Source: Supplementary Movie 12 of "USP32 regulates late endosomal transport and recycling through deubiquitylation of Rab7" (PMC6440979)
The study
The authors use siRNA knockdown, mutants and live imaging in human cells to ask what USP32, an enzyme of the family that removes ubiquitin from proteins, does in the endosomal system, and how this relates to Rab7, a small GTPase of late endosomes.

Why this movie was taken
It is one of a set of four comparing wild-type GFP-Rab7 and mutant GFP-Rab7-2KR, each with control siRNA or siRNA against USP32. Here, live MelJuSo (human melanoma) cells stably expressing GFP-Rab7-2KR (green; lysines 191 and 194 changed to arginine to reduce ubiquitin attachment) are depleted of USP32 (siUSP32_2). Lysotracker DeepRed (magenta) labels acidified compartments; overlap of the two colours looks whitish. Single panel, confocal time-lapse, 5 s per frame, 50 frames (about 4 min), no printed clock. Dashed white lines mark cell and nuclear boundaries as drawn at t = 0; they do not follow later movement. Scale bar 10 µm.

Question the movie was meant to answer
In cells depleted of USP32, where are the endosomes carrying the Rab7 mutant, and how do they move over time?

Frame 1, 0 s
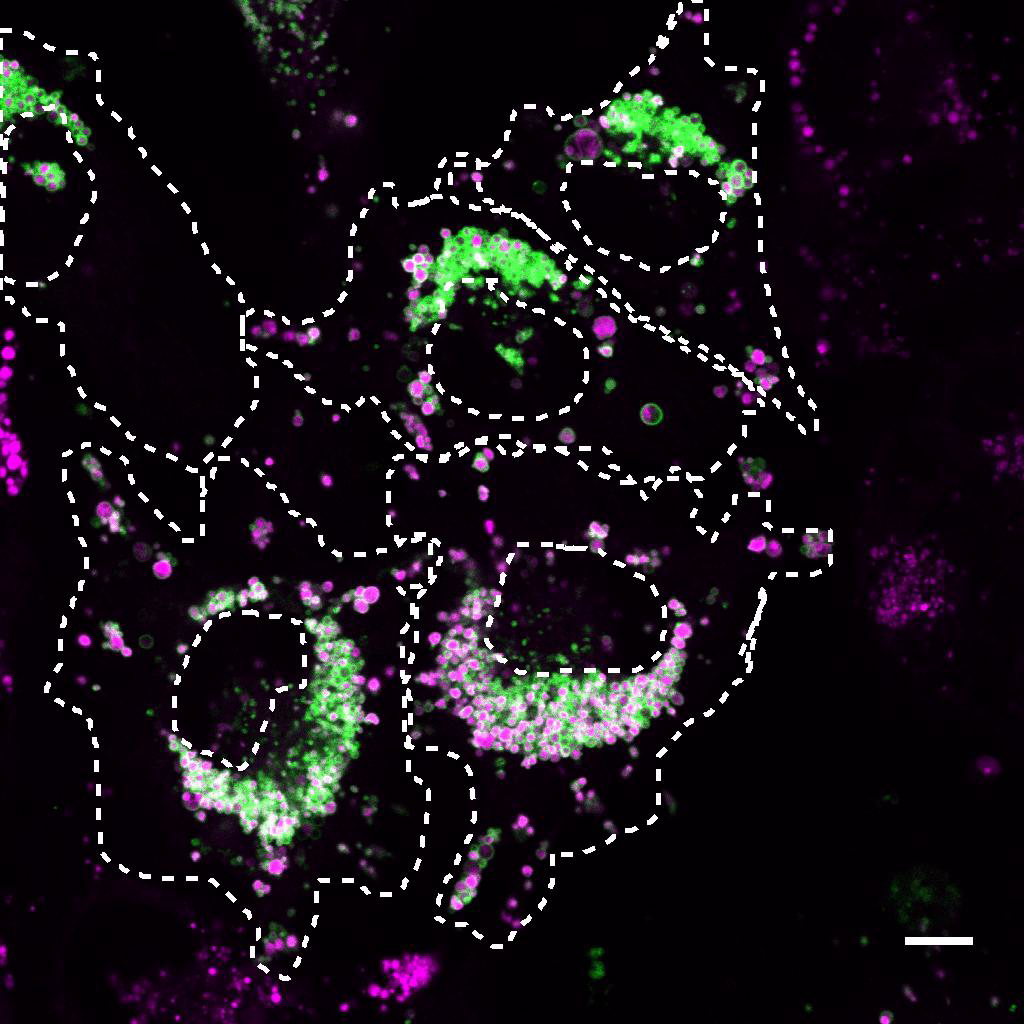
Each melanoma cell is running its late endosomal and lysosomal system, in which internalised cargo matures and is degraded or recycled. GTP-bound Rab7 sits on the outer membrane of these organelles and recruits effectors; in other work, RILP couples them to dynein for travel toward the nucleus, FYCO1 to kinesin for travel outward, and retromer supports recycling. The 2KR mutation removes two lysines near Rab7's lipid-anchored tail that can carry ubiquitin. With USP32 depleted, ubiquitin should persist on its substrates, so this movie asks how the compartment behaves when Rab7 is largely spared that modification at these sites.

At the start, most Rab7-2KR organelles are packed into a dense crescent beside each nucleus, with few in the outer cytoplasm. Many are Rab7-2KR rings around a Lysotracker-filled lumen, so the mutant still reaches membranes of acidified late endosomes or lysosomes. Cells differ: the two lower cells have mostly acidic clusters, whereas the upper clusters are Rab7-rich with less Lysotracker, perhaps less acidified or smaller vesicles. The scattered peripheral organelles are often acidic, with thinner Rab7 coats. This clustering suggests inward transport or perinuclear tethering still works, but a still image cannot show movement, and attributing it to the mutation needs the three companion movies.

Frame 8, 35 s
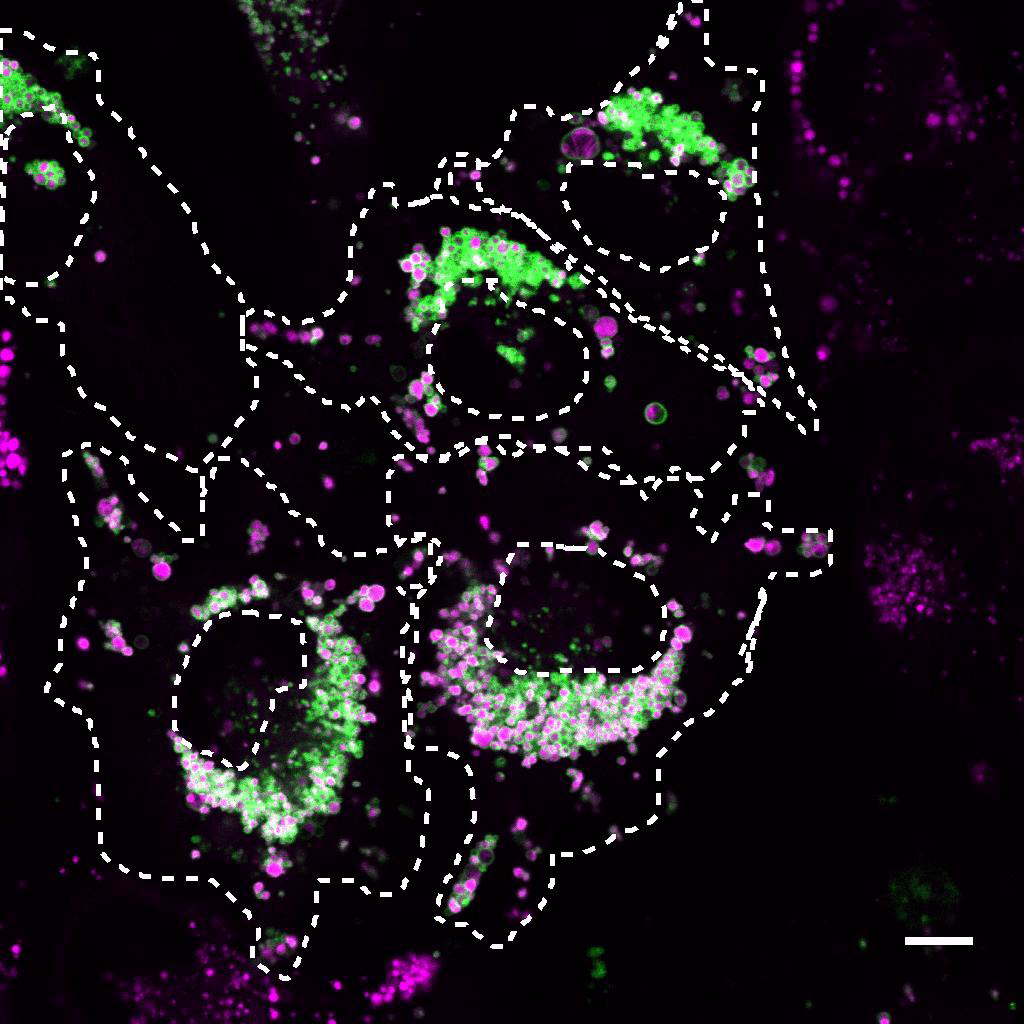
The Rab7-2KR compartment holds its position over these 35 s while its individual organelles keep jostling. Beside each nucleus the crescents keep their extent and outline, and organelles at their edges mostly shift by about a micron or less. No stream of organelles leaves the clusters for the periphery. In other work on this cell type, endosomes are held in a slow perinuclear cloud by ER contacts organised by the ubiquitin ligase RNF26 (PMC4930482), and RILP–dynein pulling also favours this position; either, or simple crowding, could hold them here.

Outside the crescents, the larger Rab7-coated organelles and peripheral groups also stay near their starting sites. The small, isolated acidic organelles are freer: in the sparse cytoplasm between the central and lower-left cells they are rearranged over a few microns. In the upper-left cell's empty cytoplasm, an acidic organelle sharpens into view at 25 s about 2 µm from where it had been a blurred spot, so it was already there and rises into the focal plane. Small Rab7-rich, Lysotracker-poor organelles lie near that nucleus too, so the sparse pool is not only acidic. Motor-driven movement probably persists, but it involves few organelles. The interval is too short to rule out slow drift.

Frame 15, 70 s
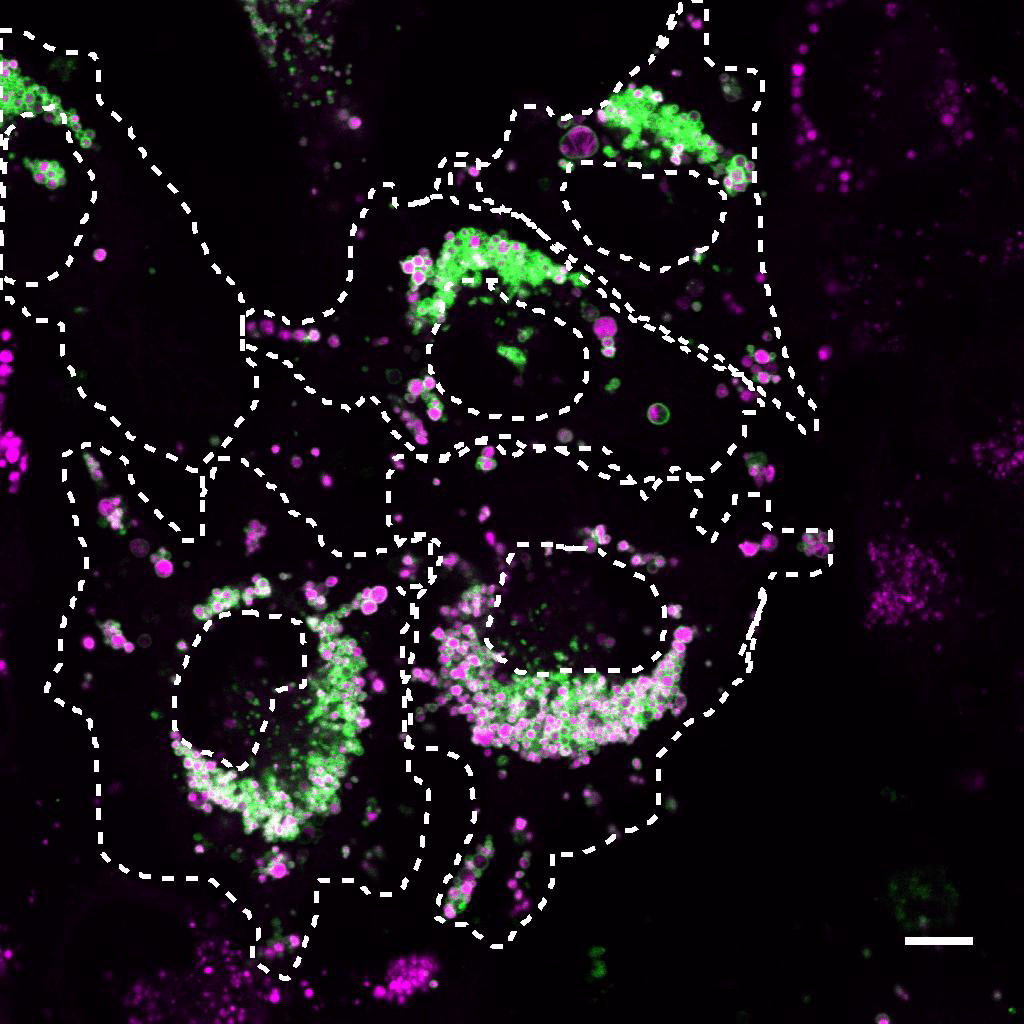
The perinuclear Rab7-2KR compartment stays anchored through another 35 s: all the crescents keep their extent and cell-to-cell differences in acidity, while organelles at their edges merely exchange small positions. Retention therefore still outweighs dispersal, without telling us whether tethers, dynein or crowding provide it.

The outer cytoplasm still carries some directed traffic. In the lower-right cell, two Lysotracker-rich organelles between the upper cell edge and the nucleus advance toward the nucleus along a common line, the leader by about 2.5 µm and the follower by nearly 5 µm. Shared direction suggests transport on one microtubule track, probably by dynein; the average pace, near 0.1 µm/s, is well below typical dynein runs, so pauses are likely. The follower wears a clear Rab7-2KR coat whereas the leader shows almost none, so inward movement at this pace does not seem to require much of the mutant on the membrane.

In the central cell's left extension, the two acidic organelles nearest the cell body stay within their row and shift in opposite directions by about 1.5–2 µm, one toward the tip and one, dimming for a while, toward the nucleus. Large Rab7-coated vacuoles barely move.

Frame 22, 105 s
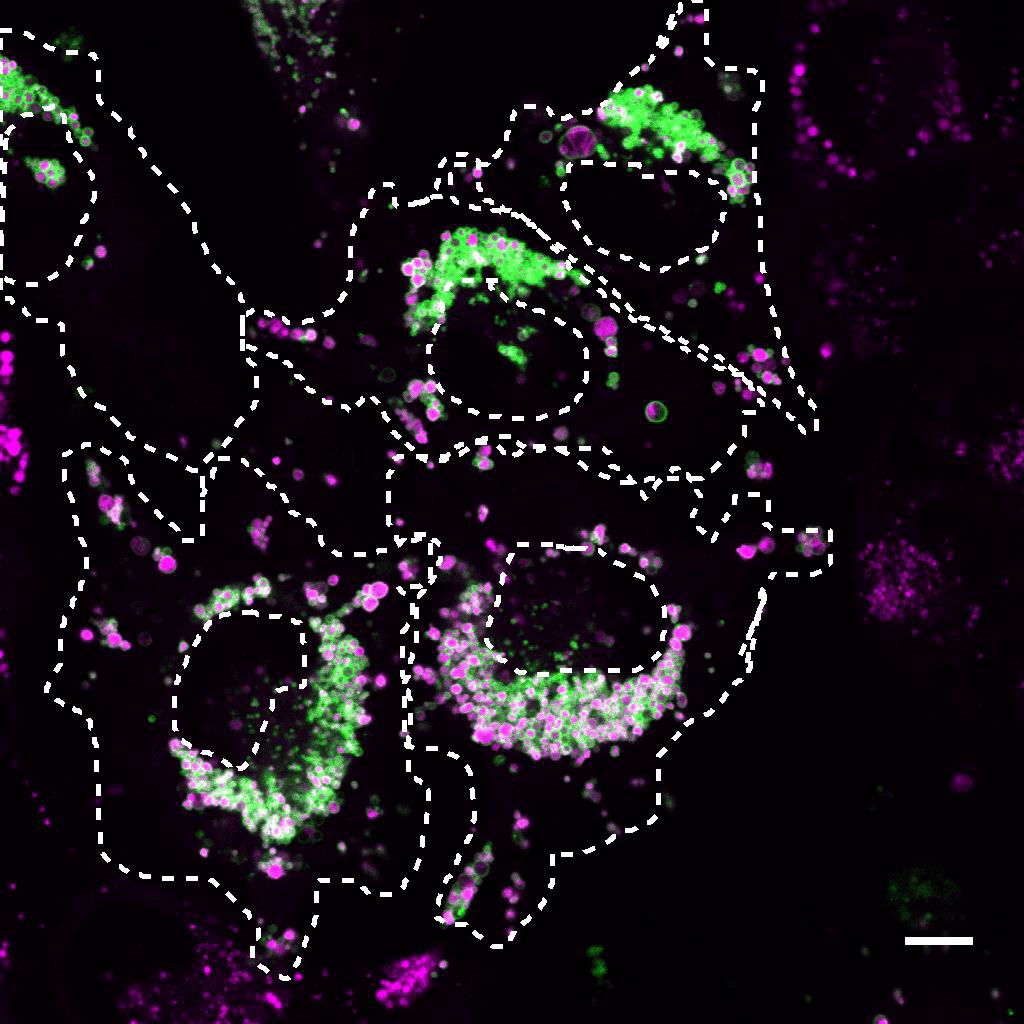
Anchoring persists: every perinuclear Rab7-2KR crescent keeps its extent, and the Lysotracker-rich and Rab7-rich clusters keep their differences. Acidified lumens therefore stay enclosed by Rab7-2KR membranes over these 35 s, with no visible net exchange between clusters and periphery.

In the lower-right cell, the two acidic organelles that had advanced toward the nucleus have now largely stalled, the leading one shifting only about a micron. That fits intermittent transport, with the motors probably disengaged, opposed by kinesin or held by a local contact.

A peripheral cluster above the lower-left nucleus shifts about a micron as a unit, suggesting that its members are held together. The main directed event is in the sparse cytoplasm between the central and lower-left cells: a small acidic organelle leaves its neighbours after 80 s and travels about 9 µm to the central cell's lower edge by 105 s. It averages 0.35 µm/s, with bursts near twice that, so it is probably carried by a motor along a microtubule. Its neighbours stay mostly local, so the release is individual.

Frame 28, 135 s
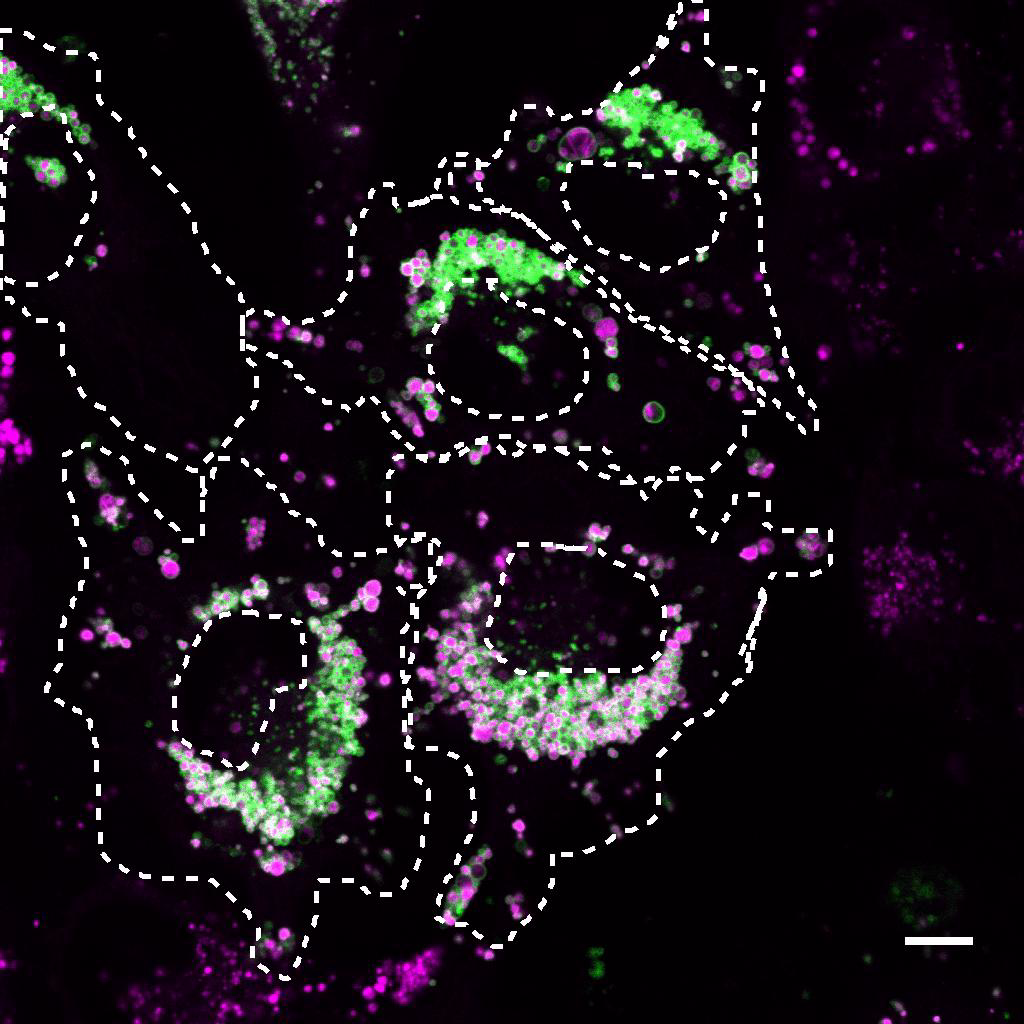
Perinuclear anchoring persists: each Rab7-2KR crescent keeps its extent and its balance of acidified and Lysotracker-poor organelles, and none visibly sheds organelles into the periphery. After more than two minutes, this means local jostling is not accumulating into dispersal.

In the lower-right cell, the leading acidic organelle near the nucleus's upper edge resumes moving, creeping about 2–3 µm inward to the nuclear margin, while its follower shifts only about a micron. The earlier stall therefore looks like a pause rather than an arrest. At under 0.1 µm/s, this steady creep is slow for a freely running dynein cargo, so drag from contacts or opposing motors probably restrains it.

Other peripheral organelles travel farther. In the same cell's lower protrusion, the two outermost acidic organelles run about 5 µm outward, past the tip as outlined at the start and perhaps into a thin process, while those behind them close into a tight group. The row thus splits by outward transport. Between the central and lower-left cells, the acidic organelle that had run to the central cell's edge turns back and covers about 6 µm in the opposite direction by 130 s, so one cargo can engage transport both ways. The cluster above the lower-left nucleus still drifts as a unit, by less than a micron, supporting physical linkage among its members.

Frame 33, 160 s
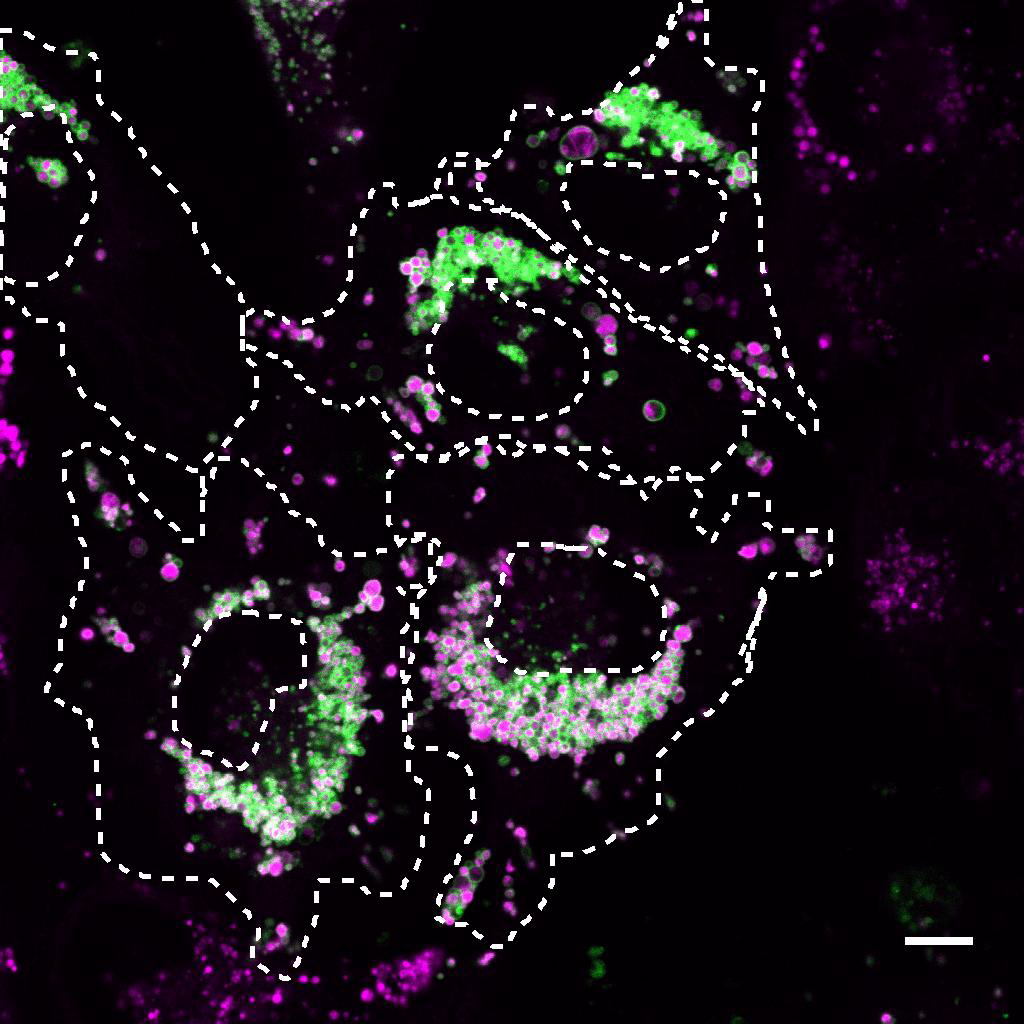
Peripheral organelles now move in opposite directions along nearby paths while the perinuclear Rab7-2KR pool stays anchored, which points to competing motors. In the lower-right cell, the Rab7-coated acidic "follower" reverses course, moving away from the nucleus toward the upper cell edge by about 3 µm, averaging roughly 0.13 µm/s. Its leader meanwhile keeps creeping about 1.5 µm the other way and reaches the nuclear outline. Purified dynein and kinesin on one vesicle are enough to produce such reversals (PMC10662051), although the motors are not seen here.

In the same cell's lower protrusion, the tightened group opens back into a row mainly because an acidic organelle, stretched as it leaves, appears to run about 4 µm toward the nucleus within ten seconds. Beside the lower-left nucleus, an acidic organelle juts out about a micron from the crescent's outer edge and then stays there, bent as if still attached. On the inner side of the same crescent, small Rab7-2KR organelles draw into a straight row about 3 µm long, probably along a microtubule. Every crescent otherwise keeps its extent, so individual transport continues without visibly depleting the clusters.

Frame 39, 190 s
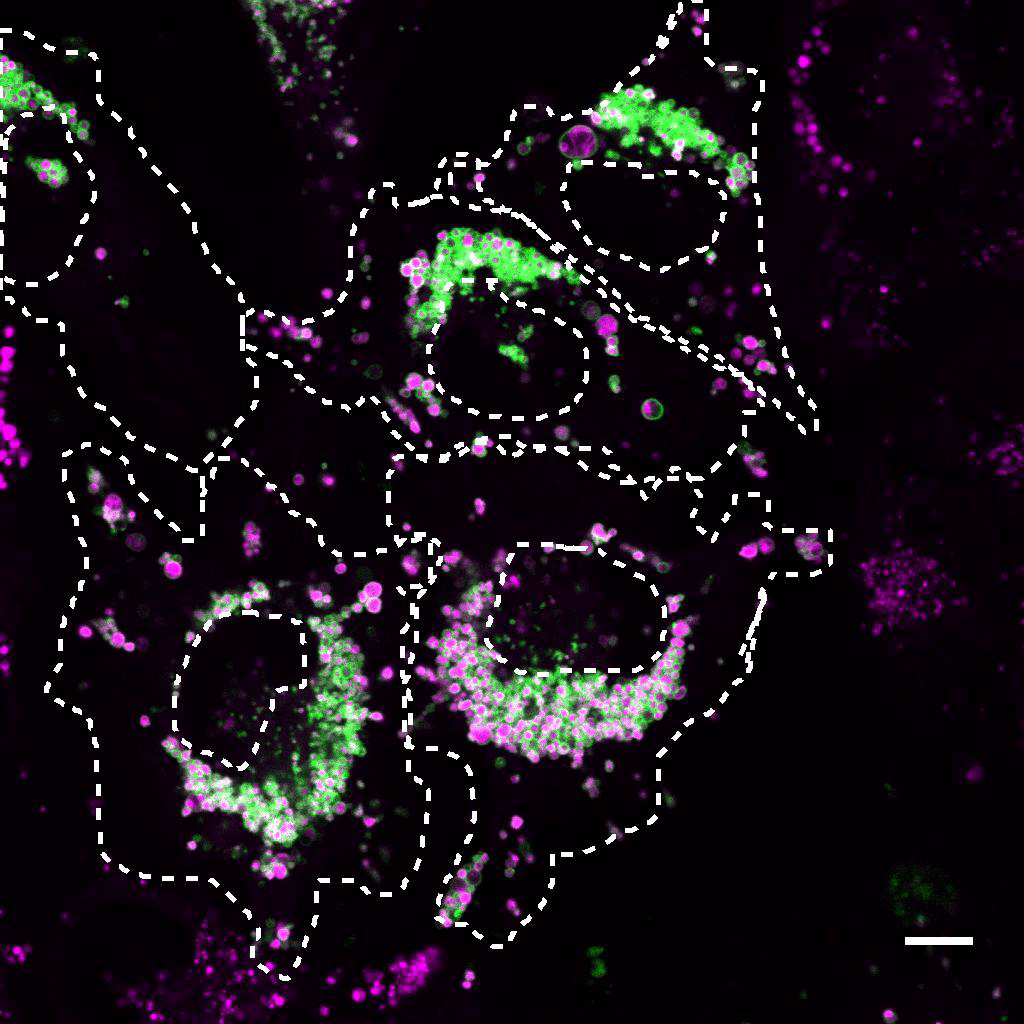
The perinuclear Rab7-2KR pool stays anchored for another 30 s, but one Rab7-2KR organelle outside it makes the fast run so far missing. In the upper-left cell's sparse cytoplasm, a small Rab7-rich organelle with only a little Lysotracker leaves the nuclear edge at about 160 s and is some 10 µm farther out by 175 s, covering about 8 µm of this in a single 5 s interval. It then turns and comes back 6–7 µm by 185 s. If this is one organelle, as its isolation suggests, its peak near 1.6 µm/s is motor speed, so Rab7-2KR membranes can still engage fast two-way transport. In other work on this cell type, few vesicles escape the perinuclear cloud to move this fast (PMC4930482).

Beside the lower-left nucleus, an acidic organelle already detached from the crescent's tip moves roughly 2 µm farther out, while its neighbours stay put. The organelle that had jutted from the same crescent's outer edge still has not left.

In the lower-right cell, the leader creeps another 2 µm and passes within the nuclear outline, presumably above or below the nucleus. The Rab7-coated follower slips back 1–2 µm toward the nucleus, mainly in the first few seconds, then nearly stalls; alternating motors or slack tethering could explain it.

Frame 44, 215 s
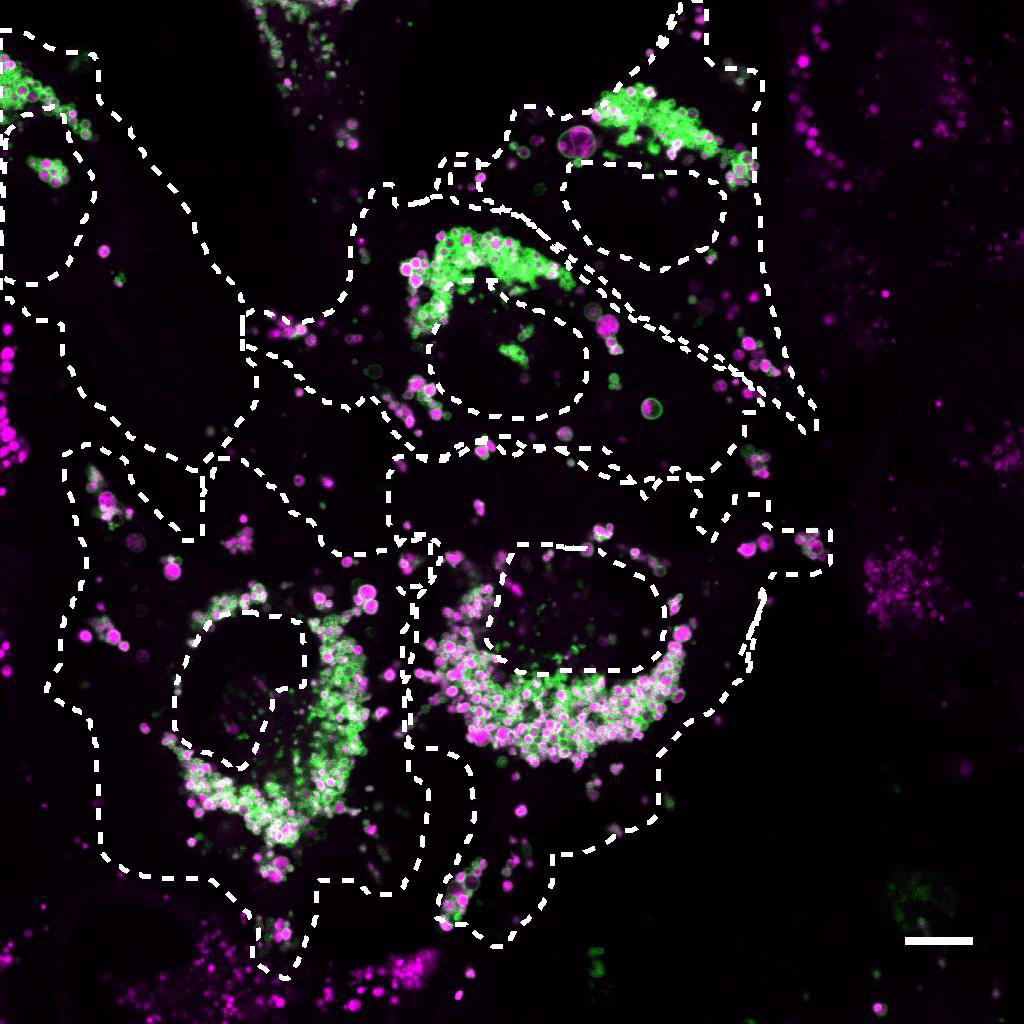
The perinuclear Rab7-2KR pool stays anchored, with every crescent keeping its extent and acidity pattern, but one organelle now visibly leaves its edge. Beside the lower-left nucleus, the acidic organelle that had jutted from the crescent's outer margin separates: a clear gap opens by about 205 s and it moves roughly a micron outward. A contact giving way to outward pull, perhaps by kinesin, would explain this slow release.

The acidic cluster above that nucleus drifts about 1.5 µm sideways, toward the cell's outer side, mainly after the first 10 s. Its members travel together but rearrange from an elongated group into a broader one, so any linkage is flexible; one motor-driven member could be pulling the others, or cytoplasmic flow could be carrying them. A separate small acidic organelle appears beside the cluster and ends closer to it.

In the lower-right cell's protrusion, an acidic organelle creeps 2–3 µm toward the nucleus, consistent with slow dynein transport. The follower near the upper edge stays put. The leader, now elongated, creeps about 1.5 µm farther within the nuclear outline and slows; having arrived there by a continuous slow path, it is probably passing over or under the nucleus. In the upper-left cell, the fast Rab7-rich organelle drifts about 3 µm farther back.

